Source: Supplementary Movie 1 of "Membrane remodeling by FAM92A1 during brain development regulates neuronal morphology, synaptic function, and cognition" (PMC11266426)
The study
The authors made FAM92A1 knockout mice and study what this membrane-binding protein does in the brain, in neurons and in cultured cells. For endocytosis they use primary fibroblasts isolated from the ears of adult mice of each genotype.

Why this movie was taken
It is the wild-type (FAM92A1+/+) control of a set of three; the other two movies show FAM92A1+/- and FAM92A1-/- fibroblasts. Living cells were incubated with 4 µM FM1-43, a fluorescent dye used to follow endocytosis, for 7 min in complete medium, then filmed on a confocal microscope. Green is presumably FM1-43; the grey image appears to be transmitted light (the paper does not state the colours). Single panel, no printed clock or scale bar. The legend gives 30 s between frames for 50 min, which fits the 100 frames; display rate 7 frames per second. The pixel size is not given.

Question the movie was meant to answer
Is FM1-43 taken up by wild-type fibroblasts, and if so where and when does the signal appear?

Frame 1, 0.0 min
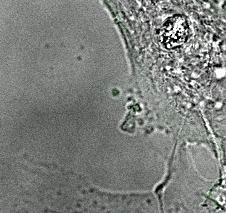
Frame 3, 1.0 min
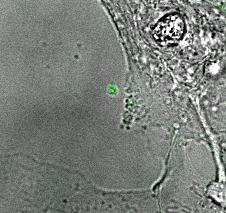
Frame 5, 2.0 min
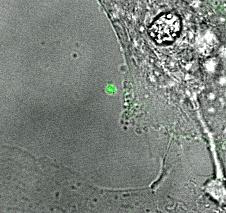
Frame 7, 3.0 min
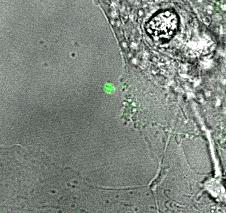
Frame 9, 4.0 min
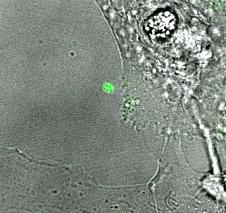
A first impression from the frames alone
The fibroblast appears to pull a substrate-anchored, dye-rich body loose and take part of it in. Seen: the body keeps nearly the same position relative to the fixed substrate spots from frame 1 to about frame 32, while the cell edge beside it spreads, folds and retracts. It is therefore probably stuck to the substrate, not a bleb on the cell. It reaches very bright dye signal within a few minutes while the living cell surface stays dim. When tall ruffles reach it (frames 32-37) its compact signal breaks up. A bright piece then lies on the cell side (frames 38-43) and rounds up in a clear-rimmed compartment (frames 45-47). Inference: the ruffles mechanically detach a dead-cell fragment, migrasome-like deposit or shed membrane, and the cell engulfs part of it. The brightest internal FM1-43 object would then be scavenged membrane that was labelled outside, not the cell's own endocytosed surface. That matters for using total internal dye as an endocytosis readout.

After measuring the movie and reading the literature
Fibroblast seems to swallow a dyed particle
In one filmed mouse skin fibroblast, the cell folds over a brightly dyed particle lying beside it and a bright piece then moves inward in a ringed vesicle, so this published example of 'dye uptake' looks more like swallowing a particle than the cell taking in its own stained surface.

What is missing comes first. This is one event in one cell, filmed in one plane, without quench, host-membrane marker or inhibitor. Whether the vesicle is sealed, what the body was, and whether ruffles pulled it loose are untested.

What is seen is clear. Near the tip of a wild-type fibroblast lies a small round body that becomes the brightest FM1-43 object in the area within about three minutes. As the field drifts in frames 1-10, the body and a dust speck move together to within about a pixel; it then stays within 1-2 pixels of fixed green spots until frame 32. The neighbouring lamella spreads and folds and stays dimmer. The body's plateau is clipped by the display.

From frame 33 ruffles fold over it. Its peak falls from 133 to 42, then a compact spot appears 13-14 pixels inward at frame 38, with a weaker remainder near the old site. The inner piece has a ringed outline by frames 45-50 and moves toward the cell centre; a green object is still there about 25 min after that. Particle ingestion is the best reading. Against it, the green dips during frames 35-37 and the sums are not conserved later, so the link between outer and inner objects is inferred; a thin tether or contact cannot be excluded; and a cell-derived body or a piece riding on the surface remain possible.

The source paper shows this same event. By eye, Fig. 7i opens at about frame 33 with an arrow on the body, and the text calls it internalisation of FM1-43 within 150 s. That clock starts about 16 min into the movie. Of the three arrowed objects, one is clearly dyed: the heterozygous particle has no green above background although a green object in the same frames is detected, and the knockout particle is nearly without green, in a movie with too little green to serve as its own control. Neither of the two other movies repeats uptake of a dyed body. The live panel thus follows three unlike particles, one per genotype. The static dye measurements and the latex-bead assay are separate data and are not challenged here.

The biology is familiar: fibroblasts engulf apoptotic cells and migrasomes. What remains is a caution about this one live panel, which z-stacks, a quencher and matched dyed particles in each genotype could test.

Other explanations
1) The body is the cell's own bleb, retraction-fibre tip or migrasome, pulled back in: about 0.25 as regards origin, and compatible with ingestion. For: it lies just beyond the lamella tip; contacts in frames 25-30. Against: fixed to the substrate and much brighter than the lamella. Not resolved.
2) The piece rides on top of the lamella by retrograde flow: about 0.2. For: single plane; the het particle also drifts inward. Against: ringed outline from frame 45 and inward travel among dark vesicles.
3) FM1-43 endocytosis of the cell's own stained surface (the authors' apparent reading): about 0.1. For: the cell surface is also dyed, and the edge stays green. Against: a bright object existed outside first; dark vesicles beside it look unlabelled, by eye only.
4) Artefact of drift, focus or repeated frames: under 0.05. No duplicate frames; drift measured. Clipping and blocky chroma limit amounts, not the event.

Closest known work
Nearest opened: PMC11266426 (source; same event, read as FM1-43 endocytosis) and PMC11473597 (migrasome review, a check: detached migrasomes are engulfed by neighbouring cells, documented in mouse L929 fibroblasts). Same: fibroblasts take in membrane left on the substrate. Different: no FM1-43 readout, and the body here is unidentified.
PMC5712531 (opened): states that fibroblasts have long been known to engulf apoptotic cells; its own work is in Drosophila ovary.
PMC8191585 (opened): RAS-transformed cells take in labelled vesicles near ruffles and move them to the perinuclear region; other cells, much smaller cargo.
PMC12963463 (opened): FM1-43FX labels apoptotic cells in intestine, attributed to paracellular permeability; weak support only.
PMC12716991 (abstract opening only): macrophage trogocytosis versus phagocytosis.
Left as new: not the biology, but that this published FM1-43 time course follows a pre-existing particle. Searches in checks gave no paper describing that confusion.

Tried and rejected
Stage drift as the cause of the body's apparent fixity: rejected, dust and body move together in frames 1-10. Body plateau as true dye saturation: rejected, 8-bit clipping. Dust as reference after frame 10: rejected, erratic; green spots used. A fraction ingested: rejected, sums are clipped and not conserved after the split. Comparing green between genotype movies: rejected, display scaling differs. Line profiles to prove absence of a tether: inconclusive.

